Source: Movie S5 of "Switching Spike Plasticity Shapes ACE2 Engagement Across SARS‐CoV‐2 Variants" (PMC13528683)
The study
The authors use high-speed atomic force microscopy (AFM) to film purified spike protein trimers from the ancestral virus and nine variants, and single-molecule force measurements to study binding to the ACE2 receptor.

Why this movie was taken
It is one of twelve raw recordings (S1-S12). The file has no variant label; if the movies follow the paper's usual order, this is Gamma, peak 1 (the faster-eluting size-exclusion fraction), but this is not certain. The protein is a prefusion-stabilised ectodomain lying on mica in buffer at room temperature. Trimers chosen for analysis have the stalk facing up and the three receptor-binding domains (RBDs) touching the mica. There is no fluorescence; the orange scale is AFM signal, presumably height. Coloured dots and lines are manually tracked positions and their accumulated paths. The methods track the farthest point of each RBD and the spike centre; the movie's colour key is not given. Single panel; stated imaging settings are about 160 ms per frame and 80 × 80 nm (100 × 100 pixels). The scale bar is unlabelled.

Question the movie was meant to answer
How, if at all, do the RBDs move relative to the spike centre over time?

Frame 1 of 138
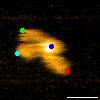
This is a single SARS-CoV-2 spike ectodomain, a trimer of three identical chains. In each chain, S1 carries an RBD that can hinge between a "down" position, which hides much of its ACE2-binding surface, and an exposed "up" position. S2 forms the central core and stalk that, in the virus, drives membrane fusion; here prefusion-stabilising changes should hold it back. There is no ACE2 or membrane in view, so any motion would reflect thermal flexibility, constrained by the mica and nudged by the scanning tip. The experiment asks how far each RBD wanders from the spike centre.

The trimer begins splayed and asymmetric: two arms lie close together on one side, while the third points away on the other. The tallest signal sits at their junction, beside the tracked centre, as expected if the stalk faces up and the RBDs rest on mica. The tracked tips lie roughly 23–28 nm from the centre. Earlier AFM put the opened RBDs of the ancestral spike 10–20 nm out (PMC9789309), so S1 is probably extended, with tip broadening adding to its reach. Whole protomers may also have come apart: in related preparations the faster-eluting fraction behaves as three loosely associated ectodomains (PMC10543594), if that is what this is. The streaked arms may be moving during the scan, but tip-sample interaction could look similar. One frame cannot show dynamics or confirm the variant.

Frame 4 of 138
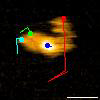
The spike is flexing around a nearly fixed core, and its lone arm makes a very large swing. The arm first lengthens and returns, then between the last two frames its tip jumps from one side of the core to the other, about 40 nm in roughly 160 ms. Its reach stays near 22–26 nm while the centre shifts only about 3 nm, so this looks like pivoting rather than stretching or drift. The paired arms turn by only about 5–10° during that jump, far less than the lone arm, which argues against rigid rotation of the whole trimer.

An RBD's up–down hinge spans only a few nanometres, so much of S1 is probably swinging on a flexible connection to S2, or a loosened protomer is swinging as a whole. Its contact with mica may have released and re-formed, helped by thermal motion or a push from the scanning tip. The faint, streaked link to the core fits a mobile arm but leaves its path unresolved. Meanwhile, the paired arms draw inward and merge, their tips closing from about 19 to 8 nm apart.

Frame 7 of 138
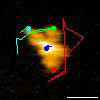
The spike keeps rearranging its arms around a core that moves only about 2 nm, and more than one arm now takes part. The lone arm sweeps partway back, stretches sideways to about 31 nm from the centre, then appears on the opposite side at about 18 nm, a tip displacement near 36 nm in one frame. That varying reach weakens my earlier reading of simple pivoting; the arm probably also bends, folds or lifts.

One of the paired arms departs, returns and departs again in steps of 16–21 nm, while its reach stays near 16–17 nm, so it does look like pivoting. Its partner shifts about 8 nm, then nearly settles, perhaps because it grips the mica better. The trimer ends with two arms opposite one.

The chains are identical and their arms merge or blur between scans, so some large jumps could be swapped identities. Unequal mobility fits independently flexible S1 arms, but tip pushing remains possible.

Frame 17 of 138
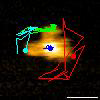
The spike's lone arm now makes a more traceable swing, and by the end all three arms have separated. The arm first extends from about 18 to 27 nm from the core. It then pivots through well over 90° at a reach of about 24–30 nm, pausing midway before retracting to about 20 nm. Continuous signal joins it to the core for much of this path, so these moves are less likely to be identity swaps. Its streaked, broken outline mid-swing suggests movement during a scan, or weak contact with the mica.

The other two arms both shuttle along the far side of the core, each with tip steps of up to roughly 12–18 nm. At the end one of them drops about 15 nm to lie opposite the lone arm. Neither is firmly anchored, so their grip on mica is probably reversible.

The core is less still than before: early on its marker hops about 8 nm in one frame, and the tall peak moves with it. It soon settles, ending only about 3 nm from where it began. The arms still look hinged to a shared core, with thermal motion or tip pushing as possible drivers. The more open layout may be transient.

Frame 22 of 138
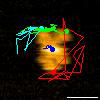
The spike holds its three-armed layout for about half a second, then all three arms turn in the same sense around the core. At first the most mobile arm lengthens to about 26–30 nm and wags, while the other two largely keep their places. This arm then swings about 24 nm around to an open flank of the core in one frame and shortens to about 20 nm, as its neighbour across the core shifts sideways. The remaining arm follows one frame later, moving about 22 nm at a nearly constant reach of 19–21 nm, which fits pivoting.

Since this arm lags, a single rigid turn of the trimer fits poorly. One arm losing its grip on mica may have loosened the others through the shared S2 core, or the tip may have pushed them successively. The core moves only about 2 nm. The last two scans are streaked and the mass on the newly occupied flank is broad, so arm identities are less secure. The open layout proved transient, giving way again to two arms opposite one.

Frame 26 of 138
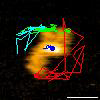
The spike settles into two quiet arms opposite one restless arm, and the motion is now almost entirely in the lone arm. Over about 0.6 s its tip wags from side to side in steps of roughly 8–14 nm. Its reach goes from about 18 to 23 nm, drops to 17 nm, then extends to about 26 nm, while the core moves less than 1 nm and the other two tips only a few nanometres.

When shortest, the arm forms a broad mass against an enlarged tall region at the core, so it was probably folded inward or partly lifted. It then opens into a slender, curved arm with bare mica beside it. That curve supports bending as well as pivoting, perhaps at linkers between S1 domains. The broad mass resolving into one arm strengthens its earlier identification. Because its neighbours barely respond, a moving arm need not loosen the others, which weakens my suggestion of coupling through S2. Uneven grip on mica or tip pushing could explain the difference.

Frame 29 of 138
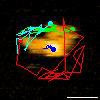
The spike's restless arm swings about 70° around the core, mainly in two steps: its tip moves about 15 nm, nearly pauses, then moves about 19 nm to lie beside the other two arms. Its reach stays near 26–31 nm and the core shifts only 1–2 nm, supporting a hinged S1 arm on a stable S2. During the pause, the arm is a broad outer lobe joined to the core by a lower, fainter neck. That fits domains swinging on a flexible linker, although weak contact or motion during scanning could also thin the neck.

The nearest neighbour first leans toward this arm, then moves about 14 nm away as it arrives; the third tip shifts only 4–5 nm in the same sense. This reopens the coupling I had played down, but crowding between arms could explain it, as could successive tip pushes. The unequal steps still argue against rigid rotation.

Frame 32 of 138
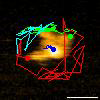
The spike's restless arm swings back away from its neighbours, restoring two arms opposite one, and then all three arms pull in. The mobile arm turns about 30°, mostly in the first step, as a broad outer lobe at a reach near 27 nm. It stretches to about 30 nm, then retracts to about 22 nm as a narrow, taller-reading arm. Bending or lifting off the mica could explain this, though streaking suggests movement during the scan.

The two neighbours barely shift when it leaves, so crowding does not explain everything; they may have been held by mica. One then shortens from about 23 to 17 nm over two frames. The other's lobe draws in only in the last frame, its edge shifting toward the vacated side, though its marker is hard to see. The low gap between these arms and the core fills in, suggesting folding toward S2.

The core stays put within 1 nm, so drift cannot explain this contraction, but the tip could contribute.

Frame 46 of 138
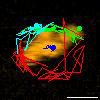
Over about 2.2 s the spike's inward pull reverses, and large swings spread to a second arm. The lone arm extends from about 22 to 31 nm within two frames, so the earlier contraction was transient. It then wags at a reach of about 24–32 nm, at one point as a broad, curved lobe with lower signal between it and the core, supporting a flexible linker. For one frame it tucks in to about 15 nm and the whole spike looks rounded and compact, then it reopens.

The second arm shuttles repeatedly away from and back toward its neighbour, in steps of about 11–17 nm at a reach of roughly 17–20 nm. One larger jump is tracked to about 27 nm, but it ends on a single-line streak and may be a scan fault. The arm finally lands about 27 nm out as a faint, nearly detached lobe. Its mica contact probably releases and re-forms, though tip pushing remains possible.

The tall peak beside the tracked centre fades over the last few frames while the centre stays within about 2 nm. The upward stalk may have tilted or been pressed down, though altered imaging force or height scaling could look similar. The core therefore stays in place laterally, but perhaps not in shape or orientation.

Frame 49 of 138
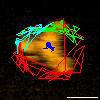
The spike turns all three arms the same way around the core and opens into a nearly threefold layout, with the arms now roughly 110–130° apart. The restless arm goes farthest, swinging roughly 110° around the core's open flank. Its lobe is first distinct on its starting side, then broad and close to the core at about 19 nm, then extended to about 28 nm on the far side, so it probably folded or lifted partway. One neighbour pivots about 50° over successive frames toward the space it left. The second arm, faint and far out earlier, loses its separate lobe and then reappears about 25° around at roughly 20 nm.

Unequal angles rule out a purely rigid turn, but the shared direction fits some whole-trimer rotation, coupling through S2, or tip dragging. The core also shifts about 4 nm in the last step, so my picture of a nearly fixed S2 needs loosening: its hold probably slipped, although the marker is placed by hand.

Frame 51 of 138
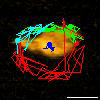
The spike's open threefold layout lasts no longer than one frame: it collapses into two arms near each other opposite one, within about 0.3 s. The restless arm first shortens, its reach dropping from about 28 to 20 nm with little turning. It then pivots roughly 45° at a nearly constant reach of 20–21 nm, so folding toward S2, or partial lifting, probably came before the swing. Its neighbour first turns toward it, then backs off about 7 nm as it arrives. Crowding could explain that retreat, but this neighbour's lobe merges into the body, so its tip position is uncertain. The third arm stays 24–26 nm out and shifts only a few nanometres, suggesting a firmer hold on mica.

The opposing first turns argue against whole-trimer rotation here. S2 stays within about 1 nm of its new position, so any slip was brief. The smoother, more compact final outline fits S1 packed closer to S2, although tip compression could contribute.

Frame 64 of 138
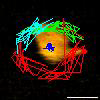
The spike swaps which arm is mobile: the arm I took to be firmly held now swings freely, so that inference was wrong. Within two frames (about 0.3 s) its tip moves about 25 nm, turning some 60° at a nearly constant 25 nm reach. It reappears as a nearly detached lobe with bare mica where it had lain, which suggests reversible grip and a flexible hinge. It soon returns to its old side and is tracked through another one-frame jump of about 25 nm. That jump lands where a neighbour's tip had just been, so the two may have been swapped. It then keeps to its old side for about a second before swinging away again.

The neighbour shuttles along its own sector in turns of roughly 30–50°. The formerly restless arm wags back and forth in steps of about 16–22 nm, once as a separate lobe. It tucks in to about 18 nm, then swings back and extends to about 28 nm as a slender arm, consistent with folding and reopening. Tips hidden among the tracks are uncertain.

During the first swing one other arm hardly moves while the other goes out and back, and later turns oppose each other. With the core held within about 3 nm, this favours independent arms over whole-trimer rotation, though tip pushing remains possible.

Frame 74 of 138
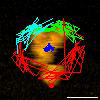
The spike stays compact for about 1.3 s, then throws one arm far out in a sudden swing. The slender arm first draws in from about 28 nm to a short lobe. It wavers near 21–26 nm without leaving its sector, as if folded toward the core or partly lifted. Then, within about 0.3 s, its tip travels roughly 32 nm, turning about 70° and mostly in one frame, to lie near 30 nm out on the core's open flank.

The mass just beside the core empties too, exposing a dark notch. More than the RBD tip has therefore probably moved: much of S1, or a loosened protomer, seems to have swung. Only a low, streaked bridge joins the broad new lobe to the core.

The neighbours keep their sectors, and the centre stays within about 2–3 nm, arguing against whole-trimer rotation. The tall signal beside the centre comes and goes, then dims as the arm swings. The stalk may have tilted, but motion during scanning or tip pushing could also explain the streaked, lower core.

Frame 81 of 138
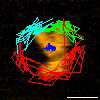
The spike's far-flung arm takes one more fast step, then folds in and reopens, staying on the core's open flank instead of returning to its old side. Its tip first moves about 19 nm in one frame, turning roughly 35–40° and reaching about 34 nm from the core. Over the next two frames it shortens to about 17 nm while turning back only slightly. When shortest, the lobe is broad and reads tallest, which supports folding or lifting off the mica. It then lowers and settles near 22–25 nm, probably regaining its grip on the surface. A low neck to the core again fits a flexible hinge.

The other two arms broadly keep their sectors; one side bulges beside the core for a single frame, then recedes. The centre moves only a few nanometres, favouring independent arm motion, though tip pushing could also fold or lift an arm.

The tall core signal returns while the arm is most extended, so I was wrong to link its dimming to the swing.

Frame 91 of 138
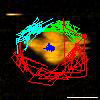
The spike's mobile arm returns to its old side, then wags there for most of the next 1.6 s, so any grip it had regained on the open flank was brief. Within two frames its tip travels about 32 nm, turning some 65° and stretching to about 34 nm as a nearly separate lobe. It turns further, swings back faint and low at roughly 22–25 nm, then re-extends to about 31 nm before shortening and merging with the body. Finally it turns about 75° the other way within two frames, ending near 28 nm as thin streaks, probably moving during the scan or poorly held.

A rounded mass stays beside the core after the arm leaves, so perhaps only the outer part of S1 swings, on a flexible linker.

The neighbour across the core extends briefly, withdraws, then turns outward again, opening a notch beside the third arm. The core shifts only 1–2 nm, favouring independent arm motion. The arms' last turns share a direction, so coupling or tip pushing remains possible, and identities are less secure where tracks overlap.

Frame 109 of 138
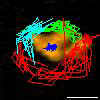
The spike's restless arm keeps wagging in its own sector while a detached lobe appears beyond it for a single frame. The marker follows that lobe to about 40 nm from the core, at the edge of the field, yet signal also remains where the arm had been just before and after. The lobe is therefore at least as likely to be a loose fragment or neighbouring molecule as the arm's own outer domains on a stretched linker. One frame later the arm is tracked at about 28 nm, joined to the body.

Soon afterwards the arm across the core pivots about 50° toward the open flank at an 18–20 nm reach. Mass leaves its old side and fills the new one, so this is a real swing. It goes back within one frame, and the trimer stays compact and rounded for about a second. A shorter dip the same way comes later.

The restless arm then makes a fast sideways excursion of about 20 nm, out to some 34 nm, and returns within about two frames, ending as a low lobe behind a notch. The core creeps only about 2 nm. Compact packing is therefore revisited but not stable here, probably because contacts between arms, core and mica are weak.

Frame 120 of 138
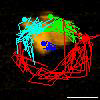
The spike now shifts at its core as its arms turn, and motion passes from the restless arm to the two on the far side. Early on, the restless arm's outer lobe clears from its lower side, in a scan broken by streaks. The arm turns only slightly and then is tracked near 34 nm from the core, perhaps held on mica, though overlapping tracks hide its tip. One neighbour turns the same way by roughly 30° over several frames. The other swings outward as a separate low lobe, reaching about 28 nm, loses it for a frame, then regains it about 24 nm out, which fits folding or lifting and reopening.

The core hops by about 6 nm in a single frame and ends some 8–9 nm from where it was at the start, at the edge of its earlier track. The main mass moves by about 5 nm in the same frame, so marker error is unlikely to explain everything. My picture of a laterally stable S2 therefore weakens: its grip probably slipped, allowing partial whole-trimer turning on top of independent arm motion. Tip dragging could do the same, and tracks hide the arm–core links.

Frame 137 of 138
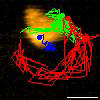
The spike's core slips further toward its two far-side arms, which move back and forth and end beside it as a broad mass. For about 1.4 s these arms mostly flicker as separate low lobes, while the core creeps about 6–7 nm in the direction of its earlier hops, then holds within 2–3 nm. The slip therefore continues and adds to arm motion, whether from weak mica grip or tip dragging.

One far-side arm then stretches outward and in the next frame jumps about 20 nm toward its neighbour, with low signal bridging the two, so it was not held for long. By the end their side reads somewhat taller, but its outer edge lies only slightly beyond where it had been. Much of the apparent filling comes from the disappearance of tracks that had covered this side, so closer packing is only weakly supported. That arm's marker and path vanish together, as happens late in other recordings of this study, so its tracking probably just ended; the signal where it lay persists, so nothing shows that S1 was shed.

The restless arm briefly swings up beside its neighbour, shortens to about 19 nm, then is marked near 27 nm next to it again. My suggestion that mica held it was true only briefly, and its tip is often hidden by tracks.

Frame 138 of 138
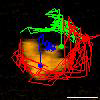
The whole spike is displaced by about 23 nm in a single frame, far more than its earlier slips of a few nanometres. S2 and the body move together, leaving bare mica behind, and the visible far-side arm tip follows by a similar distance, so it stays roughly 23–26 nm from the core. This is mostly translation, not S1 swinging. The trimer may have lost its grip and been pushed by the tip, but the shift lies almost entirely along one scan axis. With no fixed landmark in view, a scan offset or recentring is equally plausible.

The spike also changes shape: a notch opens between the two upper lobes where signal was continuous, suggesting that the packed S1 domains have parted again. The tall peak beside the core is no longer distinct, so the stalk may have tilted, or the tip may have moved it during the scan. The restless arm's tip is hidden by tracks, and the third arm remains unmarked. Measuring tips relative to the centre removes such shared jumps, but not tip-driven bending.

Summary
This single spike trimer behaves as three flexible arms joined to a slower core, with no ACE2 or membrane present. Over about 22 s, at 160 ms per frame, the arms swing, fold in and reopen. The lone arm's tip first jumps about 40 nm within 0.5 s. By about 4 s it wags while its neighbours are quiet. At 7.7 s the arms spread into a nearly threefold layout, lost by 8.0 s. Mobility then passes between arms: one held steady for a while later swings freely, so grip on mica is probably reversible. Further large swings come near 11.7–14.4 s, with reaches up to about 34 nm. A lobe tracked 40 nm out at 14.9 s lasts one frame while signal remains in the arm's usual place, so it may not belong to the arm. The core usually wanders a few nanometres, with an early hop of about 8 nm. From about 18 s it slips steadily, and the whole image jumps about 23 nm in the last frame. Thermal motion probably drives much of this. Earlier AFM of spike under similar conditions reported no noticeable tip dragging (PMC9789309), but tip pushing cannot be excluded here.

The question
Yes, they move, but the cause is only partly resolved. The tracked arm tips move extensively relative to the centre, both around it and in reach, typically about 17–32 nm. Clearly readable steps average roughly 17–25° per frame, close to the 19–24° reported for the ancestral spike (PMC9789309). Frames 22–26 and 81–83 show one arm moving while others keep their places, favouring independent motion. Frames 46–49 and 109–120 show turns in a shared direction, so coupling or partial whole-trimer rotation also contributes. Core slip in frames 113–138 shows why centre-relative measurement matters. The movie does not resolve RBD up–down hinging, because much more than the RBD seems to move. Merged lobes, a track that ends early, overlapping paths and possible identity swaps limit the data, and one molecule cannot establish a variant effect.

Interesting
1. The arms reach far for a compact spike, often with a low neck to the core, and tips in other recordings of this study reach similarly far. S1 may swing on a flexible linker, or whole protomers may have come apart: the faster-eluting trimer fraction, predominant in another group's Gamma spike, behaves as loosely associated ectodomains (PMC10543594). Confidence: moderate for extension, low on which part is released. Test with the slower-eluting fraction, simulated AFM images of both models, and disulfide-locked S1 or S2.

2. One arm explores much more of the surroundings than its identical partners. Uneven mica contact may break the trimer's symmetry. Confidence: moderate that mobility differs, low on cause, because identities can swap. Test by site-specific labelling, different surfaces, and varied tip force and scan direction.

3. Arms repeatedly fold to about 15–20 nm and reopen, sometimes reading taller when short. They may alternate between weakly packed and extended states, which could affect RBD exposure. Confidence: low to moderate, as lifting looks similar. Test with dwell-time and height analysis across many trimers, with and without ACE2 or interface-locking mutations.

